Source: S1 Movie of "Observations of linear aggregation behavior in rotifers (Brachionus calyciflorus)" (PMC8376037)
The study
The authors collected the freshwater rotifer Brachionus calyciflorus from a campus pond in Haikou, Hainan, China, clone cultured it in the laboratory (25 ± 1°C, about 130 lx, 14 h light:10 h dark, pH 7.3), fed it the green microalga Scenedesmus obliquus, and observed its behaviour at different culture densities.

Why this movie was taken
It records live B. calyciflorus in a high-density culture. The paper gives about 150 individuals per ml for its high-density observations under a stereo microscope (Motic ES-18TZLED); that this exact density applies to the movie is likely but not stated. No stain, fluorescent marker or genetic change is described. It is a single colour view in portrait format with a round field, apparently filmed through the microscope; at the end the camera is pointed away from the field, at the laboratory surroundings. No scale bar, clock or frame interval is given, and many frames are duplicates.

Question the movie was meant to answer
How do the rotifers behave and move when the culture is crowded?

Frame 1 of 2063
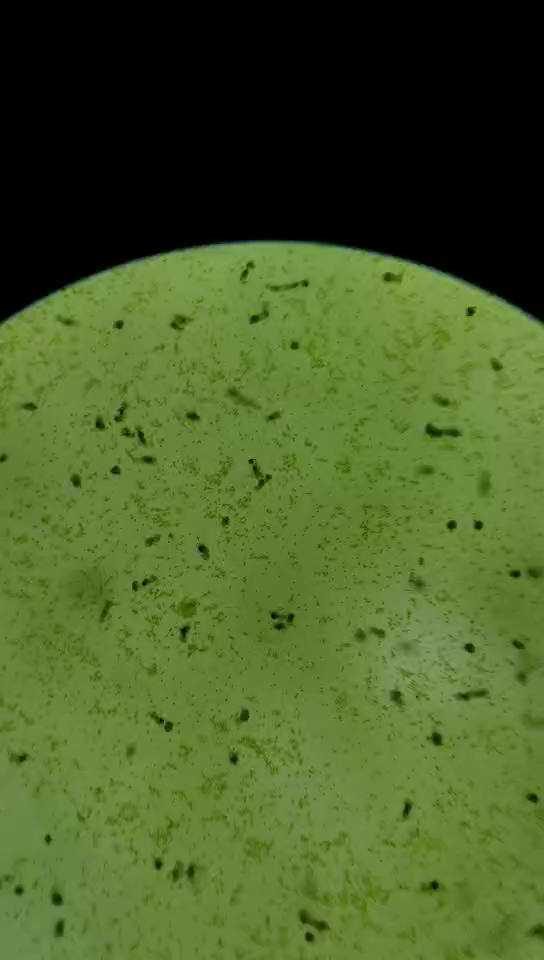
The rotifers, the dark bodies scattered through the medium, are clone-cultured *Brachionus calyciflorus* sharing the water with their food, *Scenedesmus*, probably the fine specks and loose clumps between them. Each rotifer is a tiny animal whose ciliated crown, the corona, both drives swimming and draws algae toward the mouth, where jaws in the mastax grind them. The flexible foot steers and can attach by secretions from its pedal glands. From other work, clonal females usually reproduce without males and carry their eggs outside the body, and crowding can induce sexual reproduction. Here, crowding is the condition being probed: how do animals swim when neighbours are often within reach?

At the outset, the population is dense and spread throughout the field, with many animals alone and others in twos or threes. Food still appears plentiful, so obvious starvation is unlikely to be shaping behaviour. The close groups might be rotifers in contact, females with eggs, or animals overlapping at different depths. Several dark shapes are drawn out, one long with a dense end; these could be swimmers blurred during exposure or animals lined up. A single frame cannot separate these, so persistence of the groups and joint movement will be the test.

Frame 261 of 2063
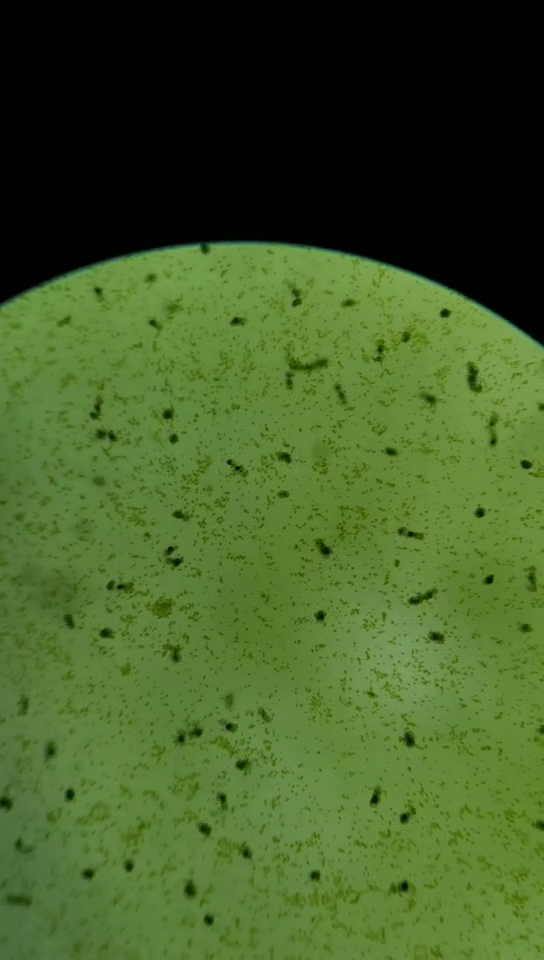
The rotifers are swimming actively through nearly still water. Their arrangement is reshuffled again and again, while the algal clumps keep their pattern apart from a slow shared shift of the view. A bulk current would have carried the food too, so the corona's cilia are probably driving this movement, with animals also crossing depths as they sharpen and fade.

A minority, at least ten animals spread from the rim through both halves of the field, stay fixed against the algae throughout. They are probably anchored by the foot, though resting or dead animals would look similar. One, in the upper middle, is a short row of two dark beads and a paler body, perhaps a female with an egg. Larger bodies crowd beside it early on and are gone by about frame 113, while the row stays and slowly swings.

The compact trio near the centre has dispersed. One dark row on the right holds together longer: it turns nearly end-on, unfolds into a line of at least three bodies and moves off along its length by about frame 65. Motion blur cannot explain that, so some rows are probably linked animals, and a row's length can be hidden when it points toward the lens. Overall crowding looks similar, without obvious gathering in one region.

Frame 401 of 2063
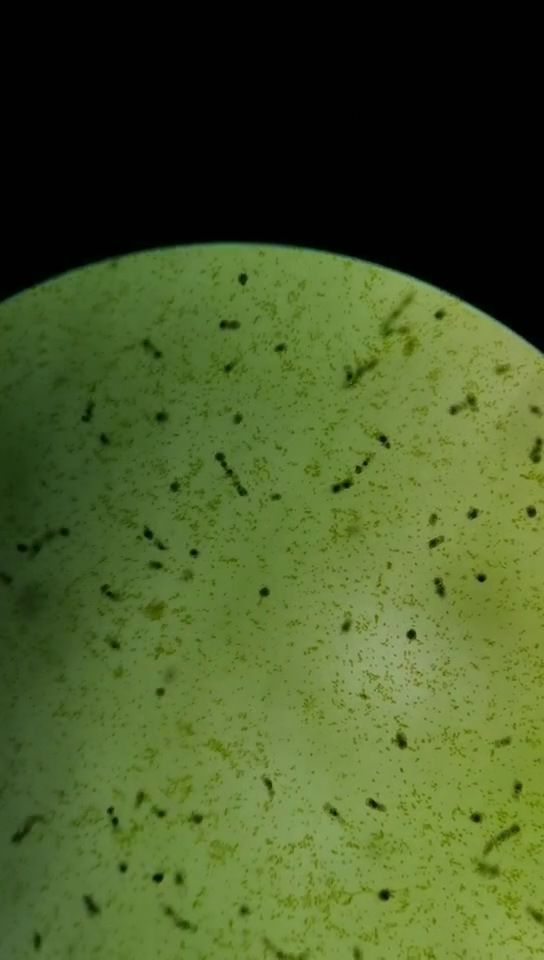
Some rotifers now appear to be linking end to end. In the upper middle of the field, the fixed row of two dark beads and a paler body held its place while another body closed in on its pale end and lined up behind it. More animals converged into a crowded knot, and one settled at the beaded end, leaving the straight, sharply focused beaded line seen now. Because the line stays put for so long with its parts in focus together, chance overlap or blur is unlikely. It is also too long for one egg-bearing female, though its middle may be just that.

Two bodies from the knot then swim away together. From about frame 361 they keep their spacing while crossing roughly three times the pair's own length of open water, and they end in line with another beaded row. A link between rotifers can therefore probably travel as well as hold.

The rotifers probably grip with adhesive from the pedal glands, each foot on a neighbour's body, with part of the string anchored; the joints cannot be resolved here. Several single animals and a nearby pair remain fixed throughout, so attachment is not confined to strings.

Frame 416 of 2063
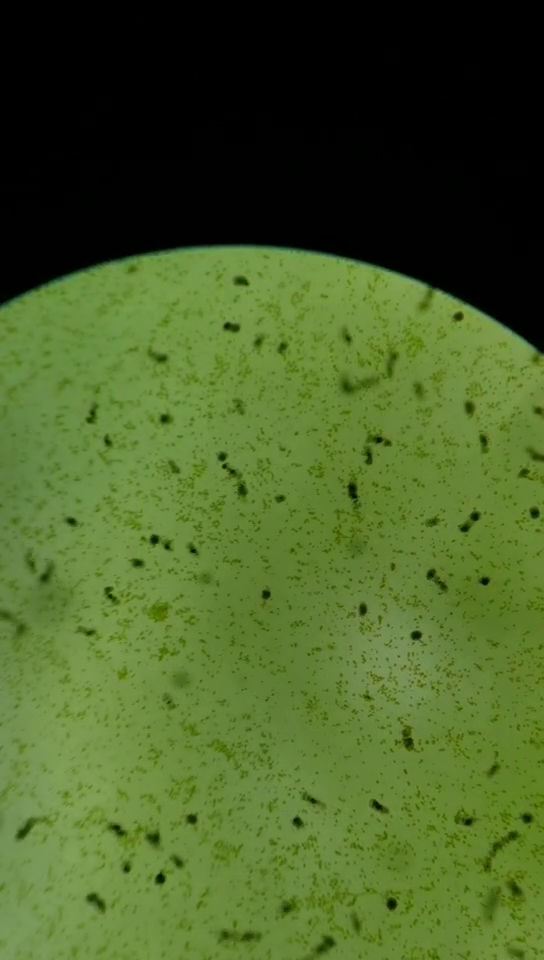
The string in the upper middle of the field behaves as a flexible set of attachments. Its upper body stays put against the algae while the animal at the lower end swivels, drawn out in line at first, then turned sideways, then seen as a round body and finally elongated again. A rotifer tethered by its foot while its corona still beats would probably pivot like this. The beads between the end bodies are smaller, so some may be eggs carried by adults, and the string may hold fewer animals than its bead count suggests.

Not every line is a stable link. Of three bodies lined up near the left margin, one moves off alone and the others shift apart, so I counted strings too freely earlier. In the neighbouring string, the lower body swings round and a clear gap opens above it, perhaps a detachment. Several single animals hold still; one below the string shows a thin process, possibly its foot.

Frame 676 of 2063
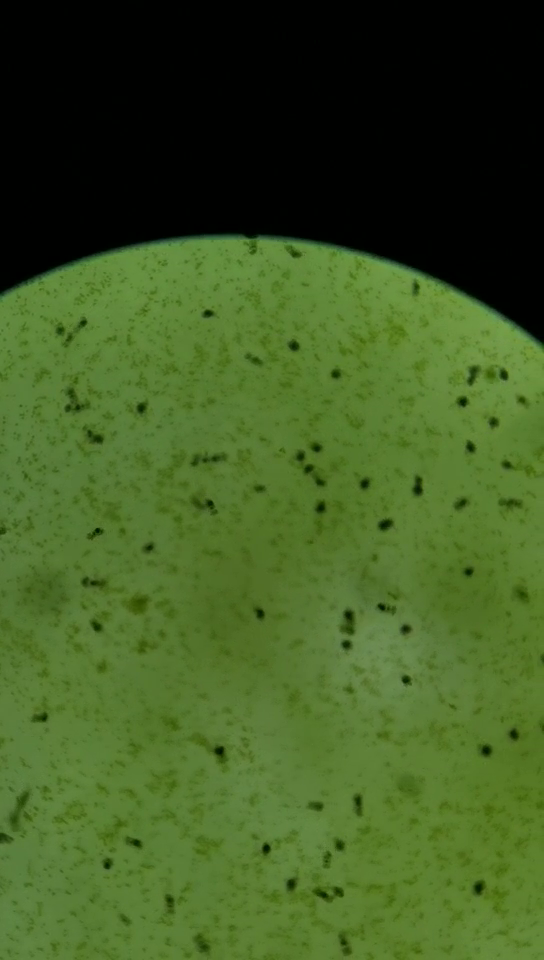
The string in the upper middle of the field comes apart, so links between rotifers there look temporary, formed and broken around an anchored animal. Its large end bodies leave by about frame 500, other animals gather beside it and move on, and what stays fixed against the algae is the same short row of two dark beads and a paler body that was there at the start. The row swings through roughly a right angle while its outer bead keeps its place. One egg-bearing female held by her foot would pivot like this, so the core is more likely one animal than several small ones, though eggs and foot are not resolved.

Toward the left margin, two other attached groups persist, their parts swivelling and apparently gaining and losing members. Between them and the core, one anchored animal is approached, briefly shares its place, then is alone again. Passing swimmers probably grip by the foot and let go, though brief overlap in depth would look alike. On the right, lines of several bodies form and scatter into separate animals. A new curved row lies near the centre, but whether it is linked cannot yet be told.

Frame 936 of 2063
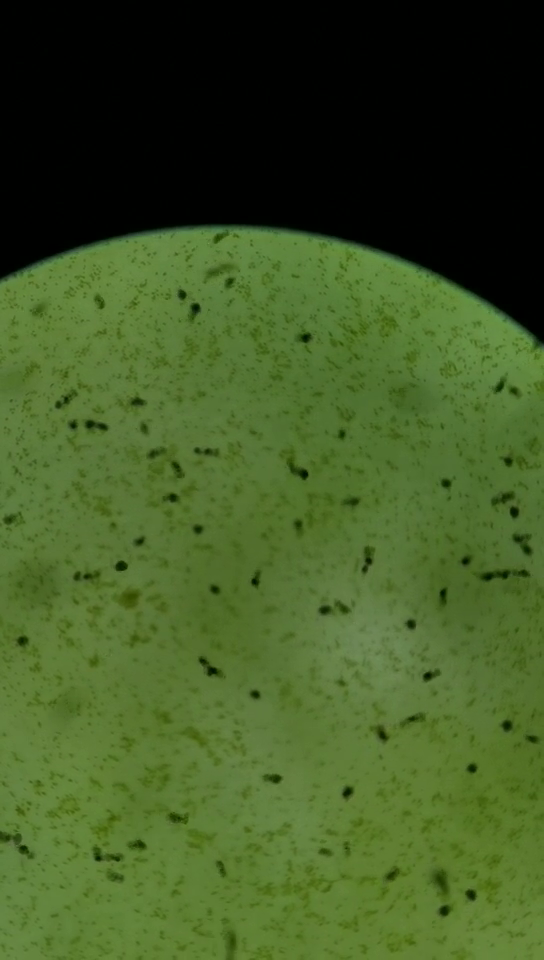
The rotifers keep rebuilding groups around the same anchored sites, so an anchored animal can outlast its visitors. At the upper-middle core, larger bodies gather again, first lining up with the small row and then crowding into a branched, X-shaped knot, before only the short row remains.

Toward the left margin, a beaded row swims in past an anchored animal. Its front bodies curl round and join from below, giving a U with the anchored animal at its base. The arms then lift clear as a beaded arch, which collapses into a branching cluster touching the anchored animal from above, and by now that animal is a short row on its own with a separate pair near by. Foot adhesive probably makes and breaks these holds, although crossing animals at slightly different depths could look similar. An attached animal can still beat its corona to feed, so holding on might spare swimming effort; that benefit is not tested here.

The curved row near the centre soon scatters, so it was no lasting chain. A new line of several bodies lies at the right, its links unproven. Between the two groups, the single anchored animal stays put, briefly joined by another, while many rotifers still swim freely.

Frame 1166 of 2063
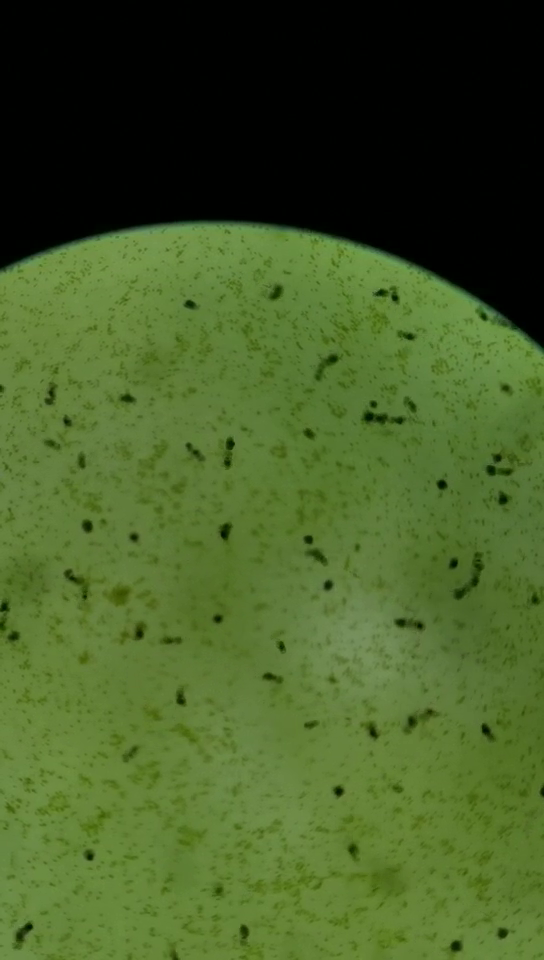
A chain of rotifers now travels as a unit through open water. On the right, a compact row lengthens into four or five beaded bodies by about frame 1085 and can be followed from then on without a gap. It slides along its own length, its leading end turning first and the rest following the same curve, inward from the rim and then round beneath an anchored animal, where it now lies. In all it passes stationary algae for more than four times its length. Unlinked swimmers would hardly keep such even spacing through a turn, so the bodies are probably joined foot to body with coronas pulling, though the joints, and who pulls, are unresolved.

Rows also meet anchored groups. Earlier, a row of three at the right edge swung round and merged with a fixed cluster, and a slanting row then drew out of that cluster and separated. Nearer the rim, other animals have lined up into the branched row now lying there.

Anchoring continues alongside. The upper-middle core holds its place, the group toward the left margin persists but looser, and several single animals on the right stay fixed. Many rotifers remain solitary: crowding has not gathered the population into one aggregate.

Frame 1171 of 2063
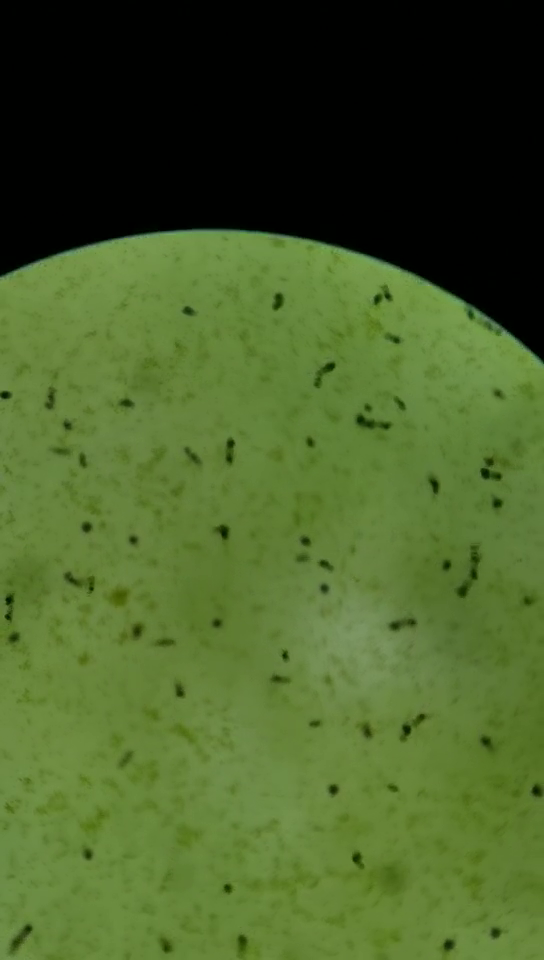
The rotifers have barely had time to swim, so this brief interval mainly shows postures within groups. The branched row near the top keeps its members and spacing while its line bends slightly, and the angled row above it also holds together. The travelling chain on the right opens from a hook toward a straighter line and edges past the anchored animal, still advancing along its own length and without losing a member. That fits flexible links, probably foot to body.

Individual bodies turn in place. A round rotifer beside the right-hand group becomes elongated, as expected if an animal seen end-on swings to side view, so body outline alone is a poor guide to size or egg load. In the small group near the rim, two bodies swing to a new angle without separating, while near the centre an elongated body draws away from a round one, so that closeness was not a firm link. The shared inward shift and softened algae come from the view and focus changing, not from swimming or feeding.

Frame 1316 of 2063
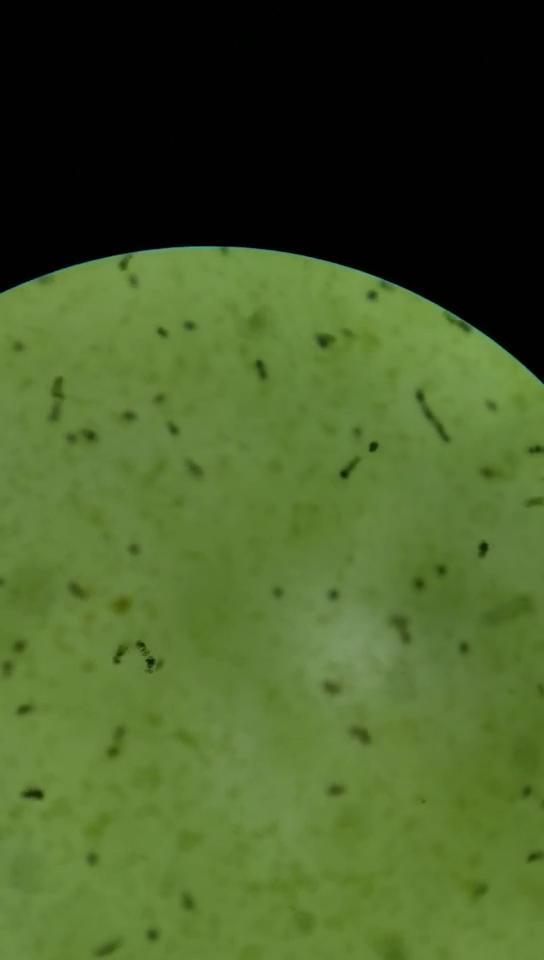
Two chains of rotifers can now be followed through open water. The one beside the anchored animal on the right straightens, loops back until its front end touches that animal in view by about frame 1217, then turns away and swims out at the right edge. Meeting a held neighbour therefore need not end in attachment.

The branched row near the top is also a swimming chain, not a group that scatters. It straightens, arches near the rim as a beaded line of five or six bodies, and moves on. It then shrinks to a short dark row as it turns toward the lens, crosses another short row, and opens again as the long, straight row now on the right; the crossing leaves a little doubt that every member is the same. A short dark body can evidently be a long chain seen nearly end-on.

Other animals hold to a surface. As the focus shifts, those fixed beside the algal clumps soften with them, so they probably sit in the same layer, perhaps anchored to settled food or the dish floor, while the swimming arc near the left-hand anchored group stays crisp at another depth. Right of centre, a two-part body keeps its place while swinging from crosswise to upright and back, like an animal pivoting on its foot.

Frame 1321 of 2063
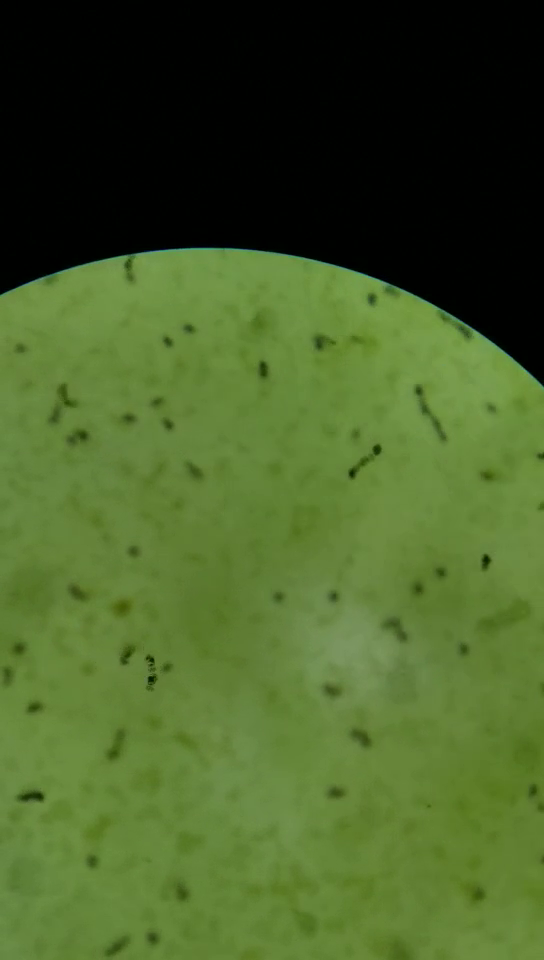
The rows behave like chains of linked rotifers. The long row toward the right, which swam there as a chain, bends at a joint partway along yet stays continuous, and it edges toward its upper end relative to the algae. A leading animal's corona may be towing others that grip by the foot. The displacement is small here, but it continues the travel already seen.

Beside it, an elongated body and a separate round one become a continuous beaded line as their ends draw slightly closer. That could be a new attachment, or a link already there that turned into view; the small beads between them could be eggs.

Near the left-hand anchored group, the crisp arc swings into an upright row and shifts past the algae, which supports my view that it is not fixed there. The two-part body right of centre pivots crosswise again while holding its place, as a foot-anchored animal would.

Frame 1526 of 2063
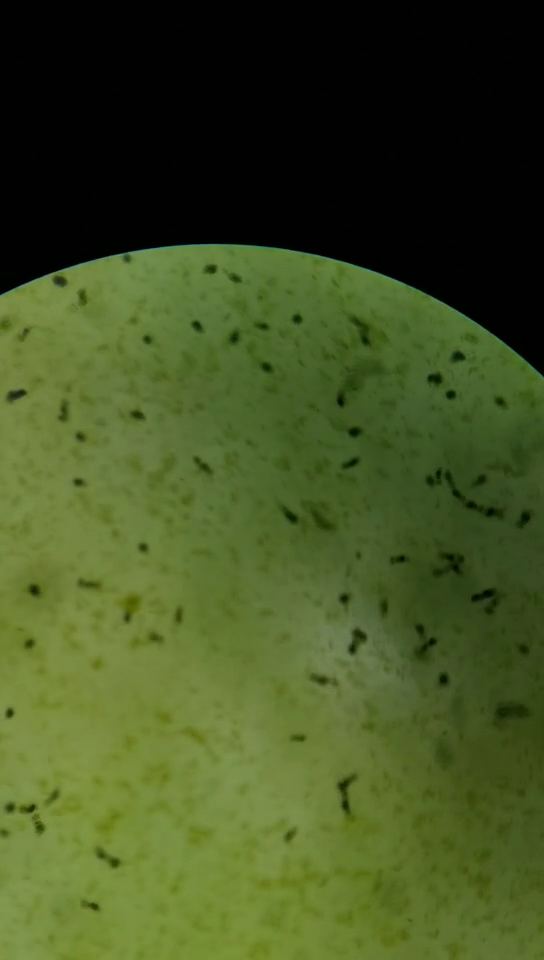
The long chain on the right swims on as one unit, changing apparent length as it turns. It shortens to a dark compact body, opens into a beaded arc by about frame 1365, draws out straight, shrinks again to a spot near 1417, then seems to fold on itself and unfold into the long curved row now lower down the right side. Its open length is much the same each time, so the animals probably stay linked while the chain turns toward and away from the lens; other bodies cross at the fold, so a change of members there is possible. The shorter beaded row beside it swims off.

Anchored animals again serve as starting points. Right of centre, two fixed animals, one in place since the start, are joined by others that crowd into a knot of short rows and loosen into the branched group there now. Lower down, a long-solitary anchored animal's site now holds a Y-shaped group, while a nearby anchored body has gone. The pivoting two-part body has shifted about two of its lengths toward the centre, so its hold was not permanent either.

Bodies are now denser toward the right. Sharper focus may exaggerate this; attraction between animals or a light response is possible but untested.

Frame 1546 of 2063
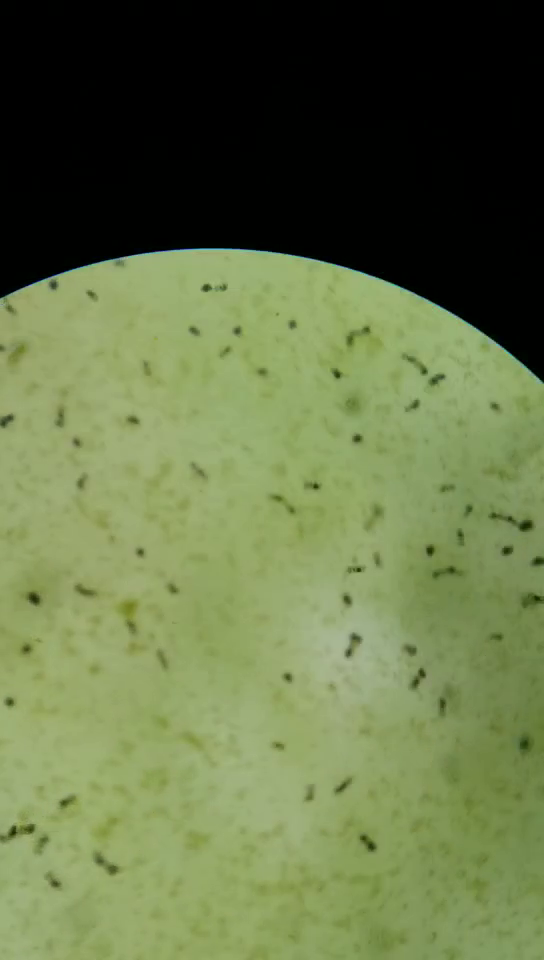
The long chain of rotifers swims out of the field as a unit. The curved row on the right slides past the algae roughly along its own length, straightening as its trailing end follows the front; only part of it remains near the edge of view. A leading corona probably tows animals gripping by the foot. A passing shadow hides part of the passage, but the row's place and direction before and after agree.

Groups also lose members quickly. In the lower Y-shaped group, the upper body holds its place while the lower one swings away and leaves, as expected if a foot lets go. The branched group right of centre opens into separate bodies, while the upright two-part body near it stays fixed. Near the rim, two bodies meet in a V and part, so that contact was brief, or only overlap.

The shadow causes no obvious halt or gathering, but it is too brief to test light responses.

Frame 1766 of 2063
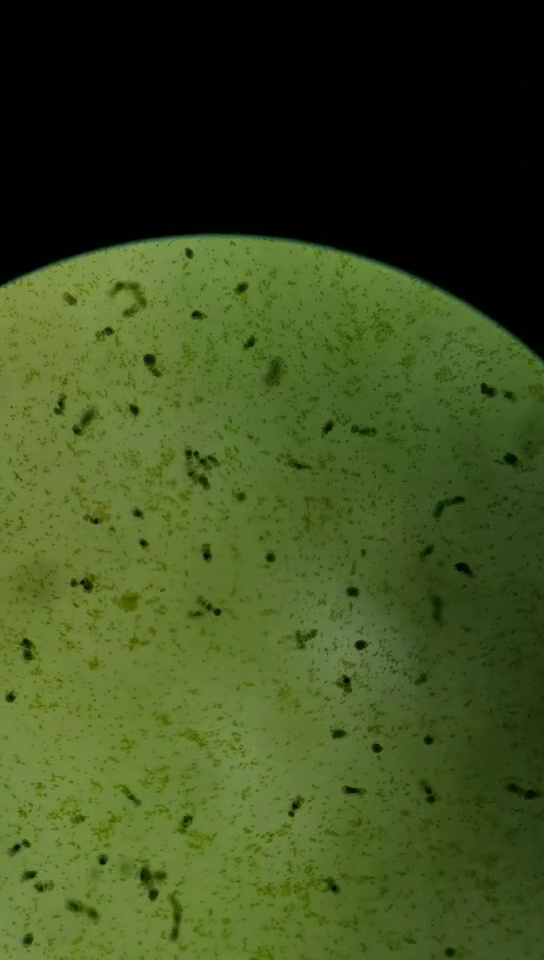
A chain of rotifers runs through an anchored group and out the other side. A row of several bodies comes in from the right edge, perhaps the chain that has just left, and its front bends sharply and reaches the fixed animals right of centre by about frame 1609. There it becomes a branched knot, from which a straight beaded row draws out and swims away, leaving a few bodies behind that later disperse. One animal at that site stays fixed throughout. Feet may grip and release as the chain passes, or it may slide by at a slightly different depth.

Another short chain leaves the left-hand anchored group near frame 1617 and swims toward the rim for nearly three times its own length. The sharpened focus now resolves the *Scenedesmus*, with many single animals crisp in the same layer, while a beaded arc near the rim and a long row at the lower left are blurred, so these probable chains lie at another depth.

A branched cluster has newly formed around the upper-middle core. The earlier crowding toward the right has dissolved, so it looks like transient movement rather than lasting attraction. Algae remain abundant, so food shortage is still an unlikely cause of the grouping.

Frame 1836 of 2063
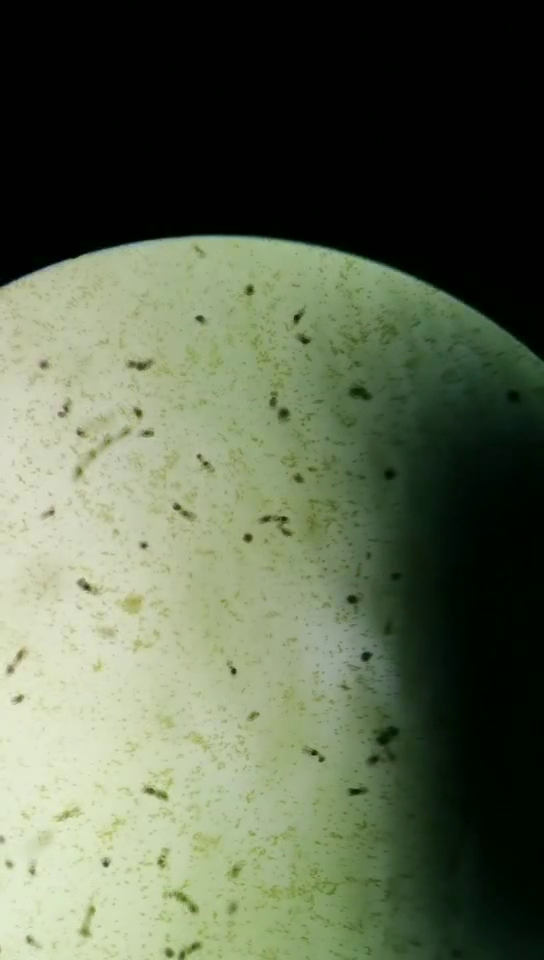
Another chain of rotifers swims as one body. The blurred beaded arc near the rim uncurls, straightens into a slanting row and moves steadily away from the rim past the stationary algae, covering about twice its own length before bending gently again. It stays continuous throughout and out of focus with the algal layer, as animals joined foot to body and driven by beating coronas in open water would. Which coronas pull, and the joints themselves, remain unresolved.

Groups elsewhere form and dissolve faster. The cluster at the upper-middle core breaks up within the first part of the interval, its bodies leaving in short rows, and the same short anchored row remains. Below two fixed animals right of centre, separate animals gather into a branched knot that is still there, while a branching cluster lower left breaks into short rows and separate bodies. The upper of the two fixed animals trails a thin process, probably its foot.

An object darkens the right side and hides its animals, so the fewer bodies there do not mean dispersal, and any response to shade cannot be judged.

